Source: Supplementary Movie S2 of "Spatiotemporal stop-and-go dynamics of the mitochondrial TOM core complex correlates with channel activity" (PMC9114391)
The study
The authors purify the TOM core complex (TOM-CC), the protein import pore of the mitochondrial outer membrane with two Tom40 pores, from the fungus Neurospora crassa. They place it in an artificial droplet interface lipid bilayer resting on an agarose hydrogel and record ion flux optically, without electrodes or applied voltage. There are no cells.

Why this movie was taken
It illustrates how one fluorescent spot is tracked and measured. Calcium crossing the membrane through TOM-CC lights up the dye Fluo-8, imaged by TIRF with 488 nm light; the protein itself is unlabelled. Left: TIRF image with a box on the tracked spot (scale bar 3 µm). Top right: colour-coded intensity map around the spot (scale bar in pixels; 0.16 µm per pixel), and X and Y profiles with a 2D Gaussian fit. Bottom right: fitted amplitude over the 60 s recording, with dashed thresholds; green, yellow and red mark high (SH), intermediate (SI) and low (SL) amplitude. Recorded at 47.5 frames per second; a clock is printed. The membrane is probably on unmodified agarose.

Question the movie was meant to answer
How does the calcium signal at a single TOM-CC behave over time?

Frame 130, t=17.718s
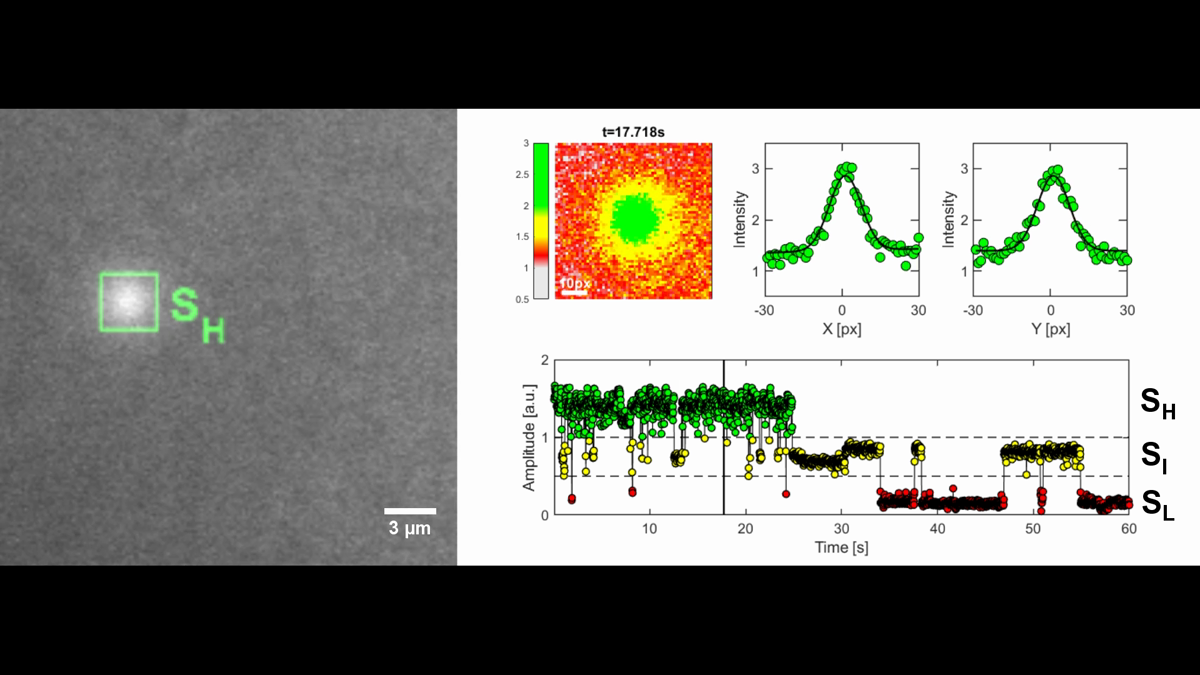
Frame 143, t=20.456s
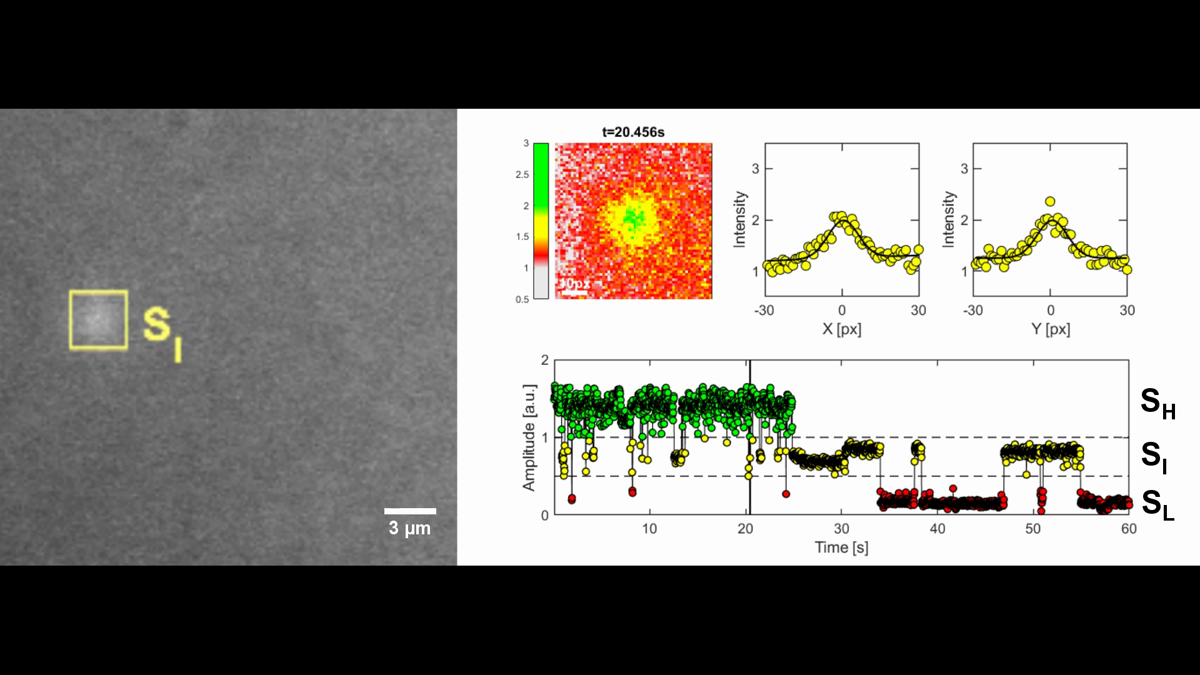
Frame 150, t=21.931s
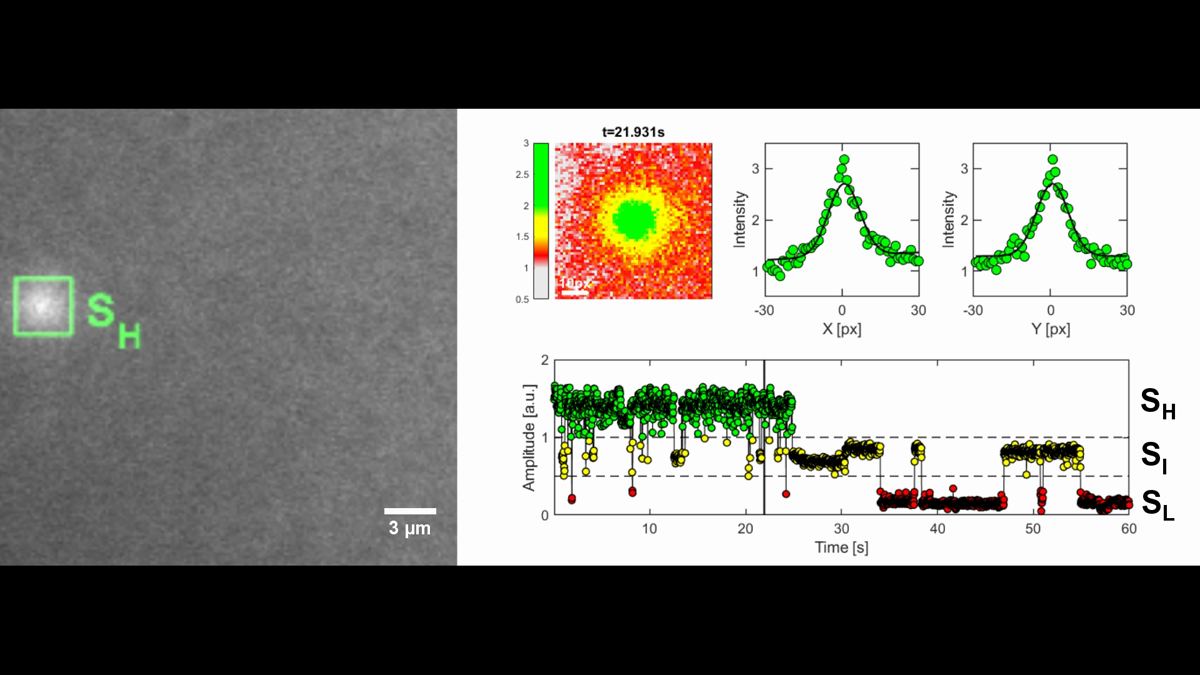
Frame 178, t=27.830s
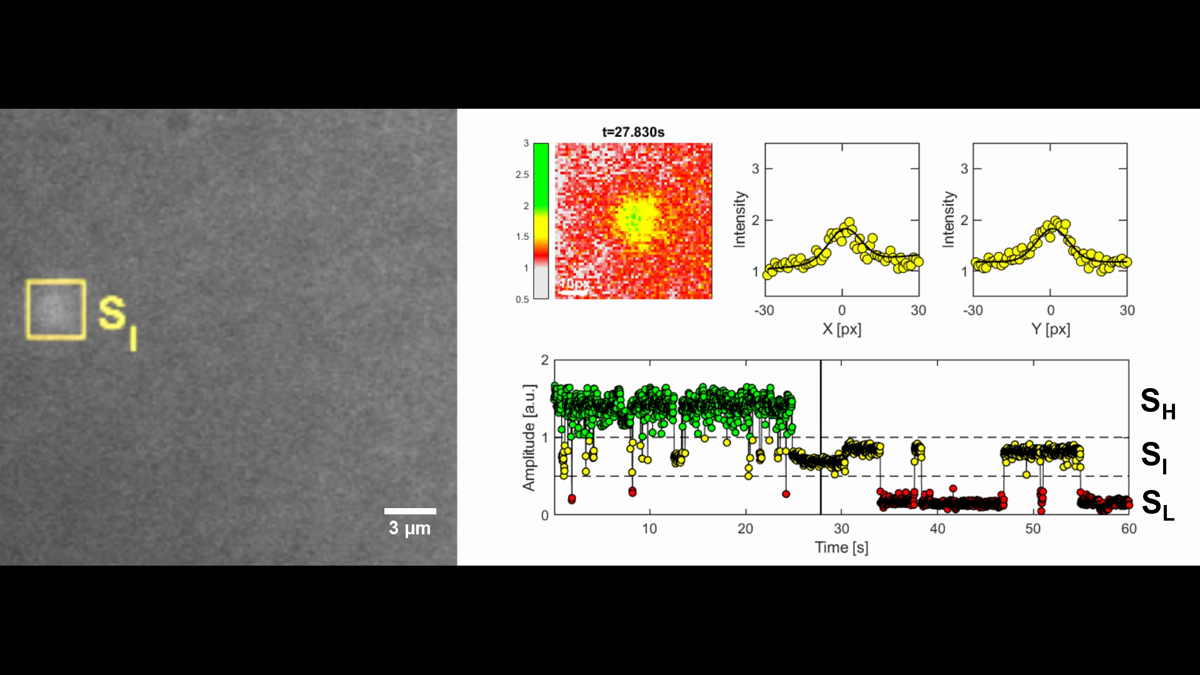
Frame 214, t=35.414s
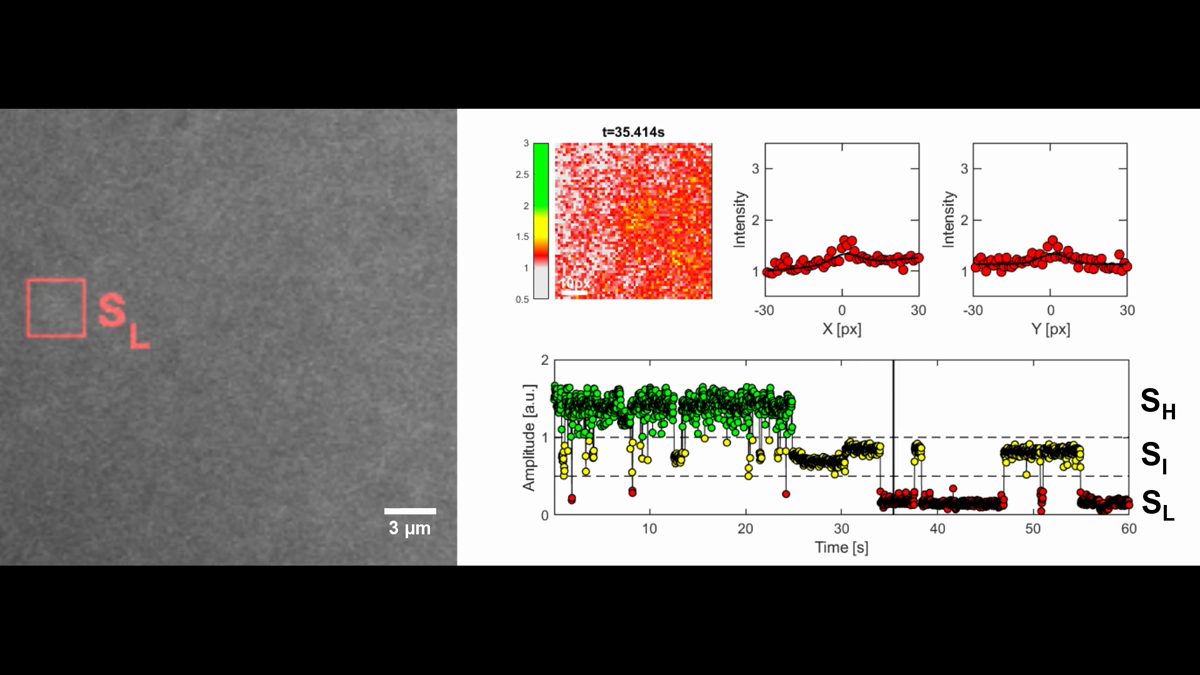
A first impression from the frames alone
Lasting arrest of the complex and loss of half its calcium flux begin within the same 0.2 s. Seen: the complex diffuses in S_H for about 25 s. It then drops to S_I and stays within about 0.15 µm for seconds, where roughly 2.8 µm of free travel would be expected. The stop near 12.6-13.4 s shows the same pairing: S_I and arrest start and end together to within 0.2 s. Nothing in an electrode-free, unlabelled, zero-voltage bilayer should link lateral mobility to pore conductance. Inference: contact of an exposed domain (perhaps Tom22) with the agarose closes a Tom40 pore, or a closed conformation protrudes and catches. The order is unresolved, so cause and consequence are open.

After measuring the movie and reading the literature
Import pore half-closes when its complex stops moving
In this recording the calcium signal of a drifting mitochondrial import complex fell to about half within 0.2 s of its lasting stop, and at two of its three clear stops overall; this is real, but it is the source paper's own headline result.

What this movie cannot tell comes first: whether the stop or the closure leads, and whether Tom22 is the contact. Samples are 0.21 s apart and Movie S1 proved to hold the same camera frames.

What is seen is clear. The complex wanders in the bright state, with median steps of 0.57 µm (D about 0.70 µm²/s). Between 24.67 and 24.88 s its amplitude falls from 120 to 59, and over the next nearly six seconds its rms extent is 0.048 µm. The dim state and the final site are reached within the same sample. The fit is not freezing: its error is about 0.11 px, and Cy3-labelled complexes also stop.

How regular is the pairing? In this one molecule, 2 of 3 clear stops are dim. The third, at 7.18-8.03 s, is equally still but only 12% dimmer. Of five entries into the dim state, two go with a clear stop, one falls inside a brief pause and reopens in place, and two show no stop. Movie S3, the only other independent TOM-CC movie opened, agrees on average: 95% of 236 dim-state steps but 3% of 117 bright-state steps are below 0.15 µm. The OmpF movie had no stop in six segments, so it tested nothing; the paper's figures show trapped OmpF with unchanged flux.

The paper's own traces show exceptions too. In Fig. S10b a molecule halves its signal at about 10 s and keeps diffusing for about 50 s. In Fig. S9c a tethered one repeatedly reaches the bright state without moving. Anchoring is therefore neither necessary nor sufficient for partial closure; it shifts the odds.

The authors explain the shift by Tom22 catching on agarose. Their Ni-NTA, imidazole, Tom40 and OmpF experiments favour it, and later simulations with Tom22 restrained agree (PMC12648644). I put it at about 0.65, with a spontaneously closed form that sticks at about 0.2. The first reader's remark that nothing should link mobility and conductance is not right: gel contact plausibly does.

Nothing in the main observation is new. The source paper (PMC9114391) names this coupling in its title, plots it in Figs. 3, 5 and S3, and shows this molecule's amplitude trace in Fig. 2c. Its peer review file even discusses the bright stop, with a 13.4% drop. Only event-by-event timing at full frame rate is left, and this movie cannot supply it.

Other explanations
(1) A spontaneously closed form sticks to the gel. For: S_I without a stop here (2 of 5 entries) and in Fig. S10. Against: tethering raises closed occupancy (paper). About 0.2.
(2) The site lowers the signal by itself (calcium supply, membrane height). For: one stop dims only 12%. Against: levels near 54, 66 and 11 at one site, spot width unchanged (19.6 px S_H, 19.0 px S_I), trapped OmpF not dim. About 0.1.
(3) The fit freezes on a dim spot. Against: position error about 0.11 px, equally still in bright S_H, dimmer S_L noisier not stiller, stops also seen in Cy3-labelled complexes. About 0.01.
(4) Chance. One molecule with 2 of 3 stops could not exclude it; the S3 steps and the paper's 187 molecules make it unlikely. About 0.02.

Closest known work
PMC9114391 (source, opened): same molecule, same coupling, same Tom22-agarose explanation. PMC12648644 (opened as passages): simulations of N. crassa TOM core complex with Tom22's IMS ends restrained to mimic stalling give a narrower Tom40 pore; same proposed direction, no imaging. PMC13695020 (abstract opening only): HS-AFM of trimeric yeast TOM, no mobility-flux coupling in what I read. Left as new: nothing in the main observation; only per-event timing, which this movie cannot give.

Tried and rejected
Interleaving Movie S1 for finer time: first alignment wrong, then the frames proved identical. OmpF stops in S6: none to test. S_L mobility: fit too noisy. S3 steps across state changes: links can swap neighbouring spots, not used. Circular-shift test: dominated by one stop, not used.

